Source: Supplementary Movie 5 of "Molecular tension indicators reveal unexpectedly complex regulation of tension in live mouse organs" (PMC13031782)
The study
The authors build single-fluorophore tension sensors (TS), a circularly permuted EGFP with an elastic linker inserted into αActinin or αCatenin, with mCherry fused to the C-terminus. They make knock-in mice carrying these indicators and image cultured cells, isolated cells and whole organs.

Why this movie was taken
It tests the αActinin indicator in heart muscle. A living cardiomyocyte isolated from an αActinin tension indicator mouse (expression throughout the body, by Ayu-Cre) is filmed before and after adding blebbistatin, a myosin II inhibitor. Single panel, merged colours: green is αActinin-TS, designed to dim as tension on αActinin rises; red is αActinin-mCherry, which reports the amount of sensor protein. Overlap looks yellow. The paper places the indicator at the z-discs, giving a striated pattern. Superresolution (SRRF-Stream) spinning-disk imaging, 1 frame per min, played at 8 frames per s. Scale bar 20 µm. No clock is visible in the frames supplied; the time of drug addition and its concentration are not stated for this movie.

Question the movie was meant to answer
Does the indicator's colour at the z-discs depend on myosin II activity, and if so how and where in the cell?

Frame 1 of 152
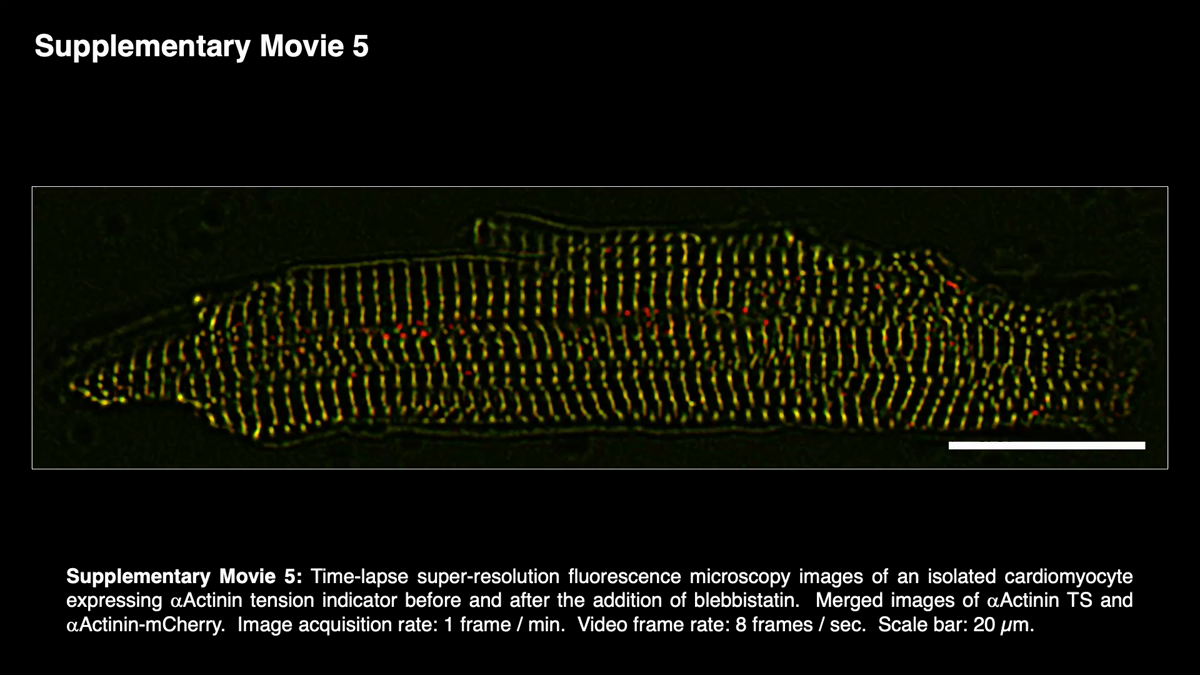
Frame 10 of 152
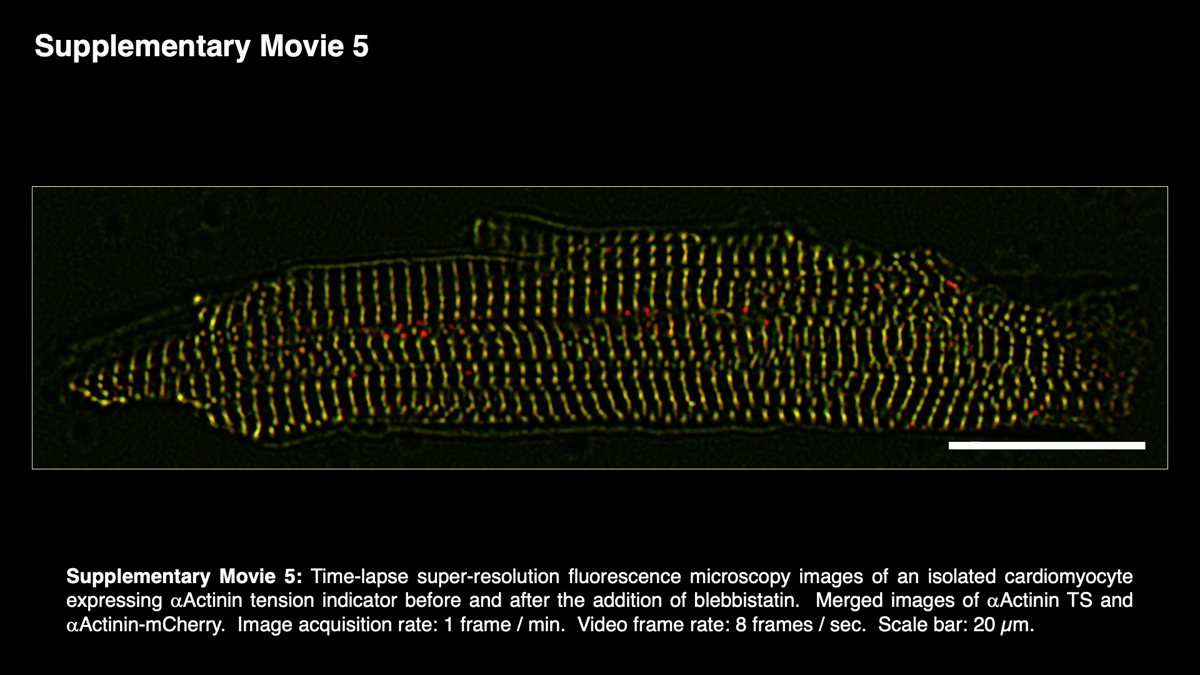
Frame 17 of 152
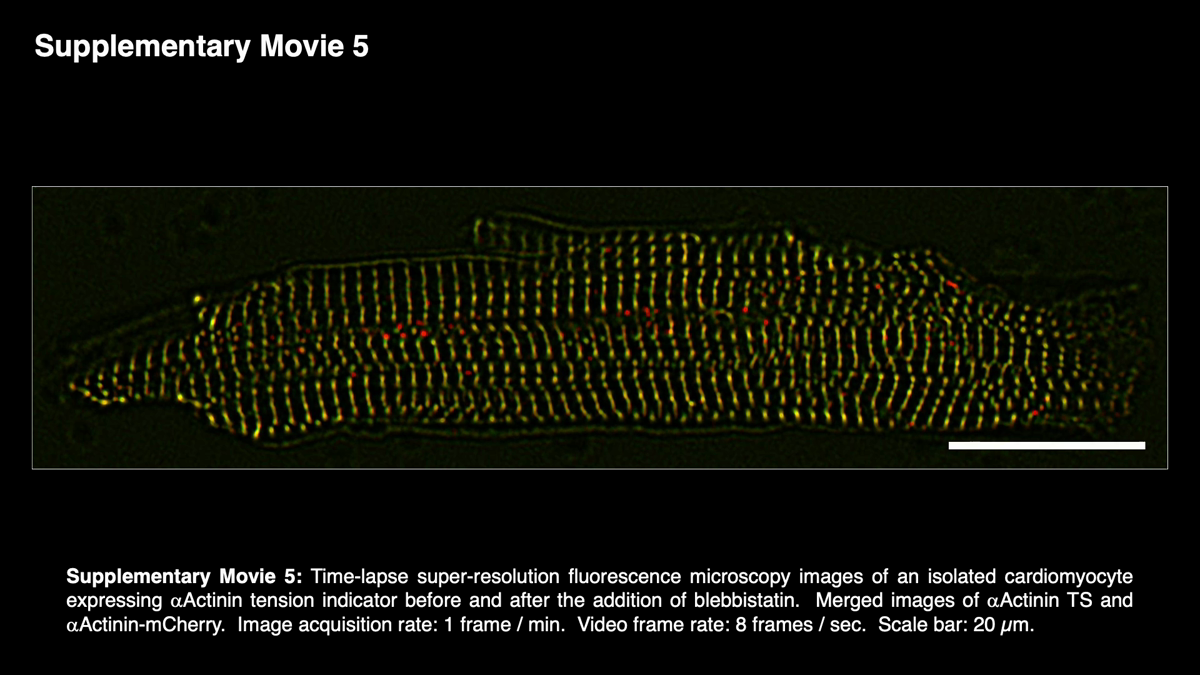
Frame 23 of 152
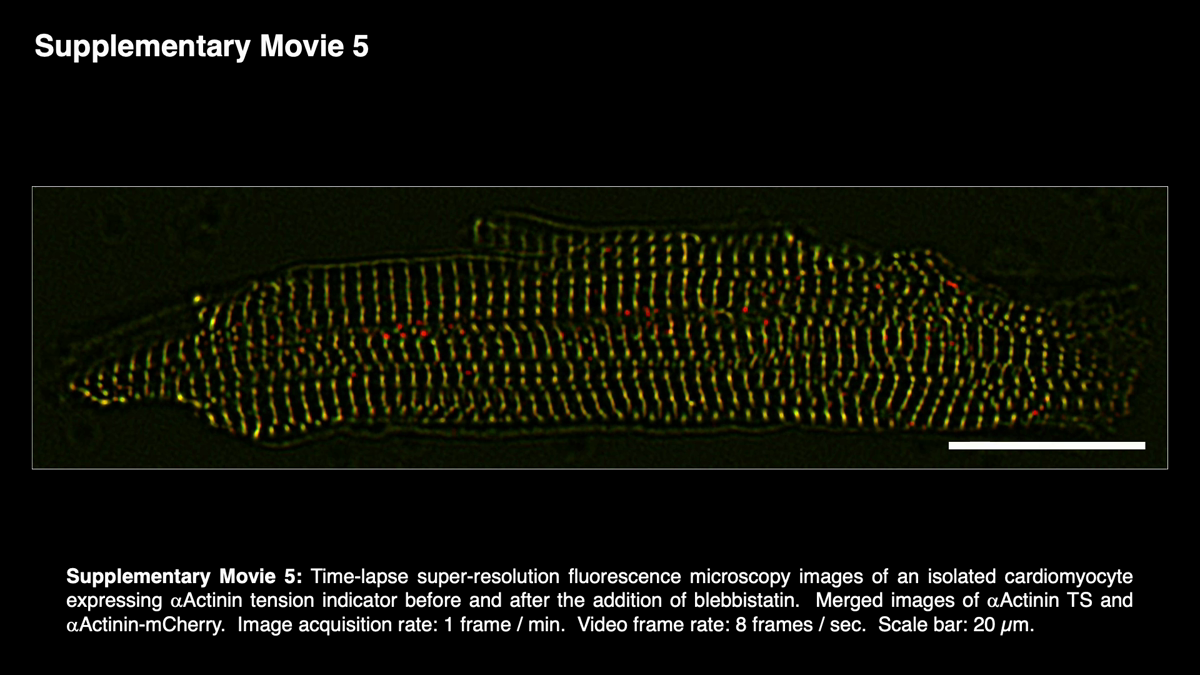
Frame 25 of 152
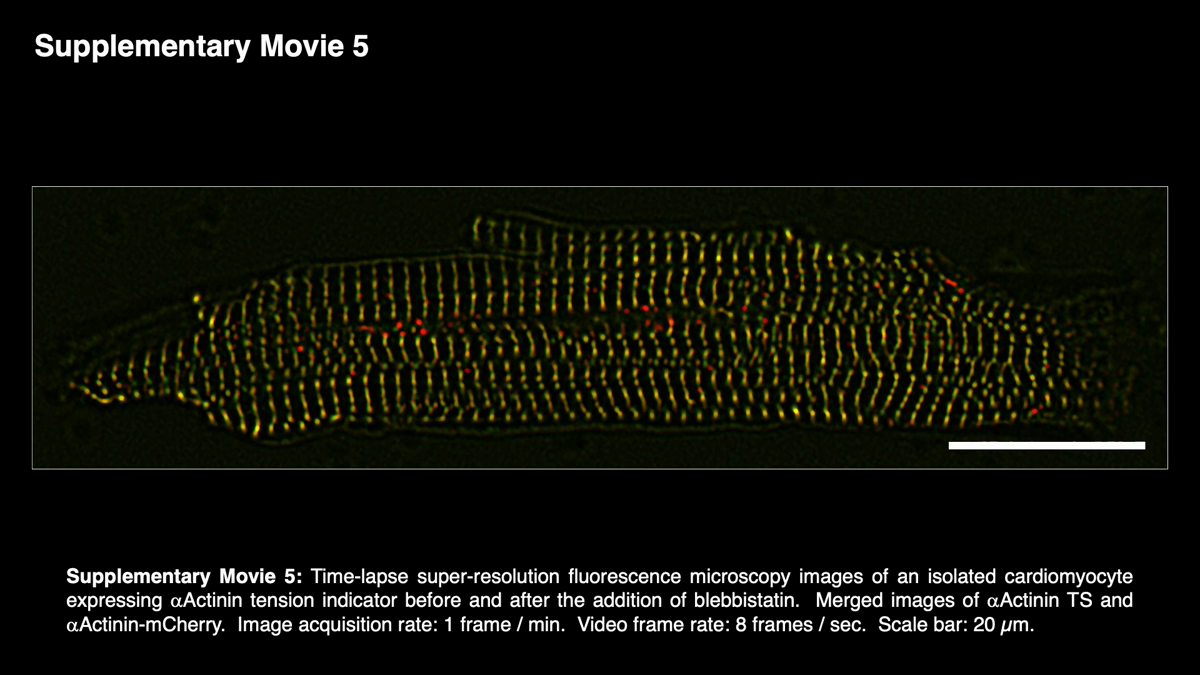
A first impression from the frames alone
The indicator reports unloading with no visible sarcomere lengthening. Seen: the TS-to-mCherry ratio ends about 16-23% above the images before frame 25, yet z-disc spacing, bends and splits hold. Known: αActinin is loaded by myosin pull and by titin anchored at the z-disc. Inference: resting cross-bridge tension may load αActinin nearly isometrically, with cell length set by titin, microtubules, attachment or internal restoring forces. If so, the sensor would detect a change in tone that sarcomere-length measurements miss. A length change below the resolution of the display, or a ratio change unrelated to force, remains possible.

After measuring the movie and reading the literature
Heart-cell force sensor brightens without axial lengthening
In one filmed heart cell, the green/red signal of a force sensor rose by about a quarter after blebbistatin while striation spacing along the cell changed by no more than about a tenth of a percent; the authors' later protocol says such cells are already kept in another myosin blocker, so the missing lengthening is largely expected and does not show what the colour change means.

In an adult mouse heart cell, a relaxed sarcomere should sit at a slack length set by titin and the rest of the cytoskeleton. If myosin were holding the cell short, blocking myosin should let it lengthen. The first reader noticed that the alpha-actinin sensor turned greener after blebbistatin while the striations seemed to stay put.

In this one cell (1 of 1; no independent repeat) that holds along the cell axis. At z-discs the green/red ratio dips about 9% by frame 26, jumps between frames 53 and 61, and ends 23-25% above the early images. A displacement fit that recovers synthetic stretches of 0.2% finds at most +0.10% axial strain at any time sampled, and -0.003 +/- 0.006% from frame 22 to 137. The distance between the ends agrees, as does Movie 6, a magnified field of the same cell.

Some measurements go against a clean reading. Apparent transverse spacing wanders from +1.2 to -2.1%, and rises during the ratio jump. Against frame 10, green is almost unchanged at the end while red is 17% lower, after a focus loss at drug exchange; only from frame 26 on is the rise clearly green. Dim pixels and red puncta gain green too.

What could not be tested: force, a vehicle or BDM-only cell, a load-insensitive sensor in cardiomyocytes, and focus. The cause of the ratio rise is therefore inference.

The authors' later protocol (PMC13652716) keeps such cardiomyocytes in BDM, a cross-bridge inhibitor, throughout imaging, attached to laminin, and calls the blebbistatin response relaxation beyond the BDM state. The source Methods place BDM in the isolation and dissociation buffer. If this cell followed that protocol, which is likely but unstated, it is not a drug-free resting cell and the lack of lengthening is largely expected. A spacing of 1.64 um, if the scale bar is right, lies below a slack length near 1.8 um, suggesting that something other than active myosin held the length.

For force: the authors report no change with BDM-only exchange, and MDCKII controls support load dependence. Against: the flexible-linker control nearly reaches the same ratio within 5 min, and the authors concede focus drift.

The paper plots the ratio (Fig. 4F); I found no sarcomere length. Dissociation of length and alpha-actinin load is reported in the opposite direction in iPSC cardiomyocytes (PMC12900557), and diastolic cross-bridge stress is established (PMC13505484). What is new is a tight axial strain bound in one cell, with an ambiguous force meaning. The decisive test is the flexible-linker or EGFP sensor in the same cells, with and without BDM, alongside measured force.

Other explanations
(a) Resting cross-bridge tension loads alpha-actinin nearly isometrically in a drug-free resting cell (first reader). FOR: ratio up with axial strain <=0.1%; diastolic cross-bridge stress is established at imposed stretch. AGAINST: the protocol's cells are in BDM, so at most a residual tension; no force measured; one cell. About 0.2, in the BDM-residual form.
(b) Focus or SRRF reconstruction. FOR: authors report axial drift at drug addition; ratio and sharpness drop at frame 26; 5-6 px lateral drift throughout; apparent transverse strain changes by 0.4-0.6% during the ratio jump. AGAINST: at 53->61 green rises cell-wide while red barely changes (102 to 103) and red sharpness falls slightly. Explains the dip; about 0.2 for the later rise.
(c) Blebbistatin fluorescence or deposits. FOR: the protocol warns of green background and precipitates; green debris at the left edge (frames 59-60) and a green round object from about frame 71 (supplied frames); the gain is partly additive: from frame 22 to 137 green rises 3.7-5.3 units in bins with red below 40 and 11-13 units in bins above 60, so in relative terms dim pixels gain more (up to 58%) than the brightest z-disc bin (10%) (regression to the mean also contributes); green in red puncta goes from 18.3 to 24.5. AGAINST: cell-free green is flat or falling (13.4-13.9 to 12.0-12.5), though SRRF suppresses diffuse light; the absolute gain is larger at z-discs. About 0.2.
(d) Environment acting on cpEGFP (pH, redox, phototoxicity of blue-lit blebbistatin). Untested in cardiomyocytes; p-aminoblebbistatin controls are in other cells. About 0.15.
(e) Axial lengthening hidden by the display. Excluded above about 0.1-0.2% in this cell by the synthetic test.

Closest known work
Nearest: PMC13652716 (opened), same group's protocol: same sensor, cell type and drug; BDM throughout, response is relaxation beyond BDM, BDM-only exchange without detectable ratio change. Left as new: only the axial strain bound, in one cell.
PMC12900557 (opened), alpha-actinin-2 FRET sensor in hiPSC cardiomyocytes: circular cells shorten sarcomeres without FRET change. Same idea that length and alpha-actinin load can dissociate; opposite direction, fixed cells, no blebbistatin.
PMC13505484 (opened), diastolic cross-bridge stress in intact mouse myocytes at imposed stretch before and after BDM; cites King 2011 for comparable blebbistatin results. Bulk force, not a molecular sensor.
PMC7567829 (opened), Z-disc lattice differs between relaxed and activated myofibrils; no live sensor.
PMC7203132 (opened), slack length 1.8 um in WT mouse permeabilised myocytes.
PMC4522161 (opened), rat cells stored in BDM or blebbistatin keep control sarcomere lengths. King 2011 itself was not found or opened.

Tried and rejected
Hidden axial lengthening: rejected above 0.1-0.2% by the synthetic-stretch-validated fit, end-patch distance and FFT. Local ratio-strain coupling: none found. Red loss alone making the ratio: rejected, green rises 75.5 to 106 from frame 26 to 137 while red goes 97 to 100; from frame 10, green returns only from 105 to 106 while red falls 120 to 100, so against the very first images the ratio gain does depend on red not recovering. Saturation: no mask pixels at 250 or more. Sensor-free outlines as an internal control: failed, masks drifted off the line or included z-discs. A faint structure at the far right showed no ratio rise (1.40 to 1.375) but is mostly background. The background mask in a check was empty; cell-free boxes used instead (one box fell outside the panel). Transverse change exceeds the fit's error but cannot be attributed. Three scripts stopped with errors and were rerun.

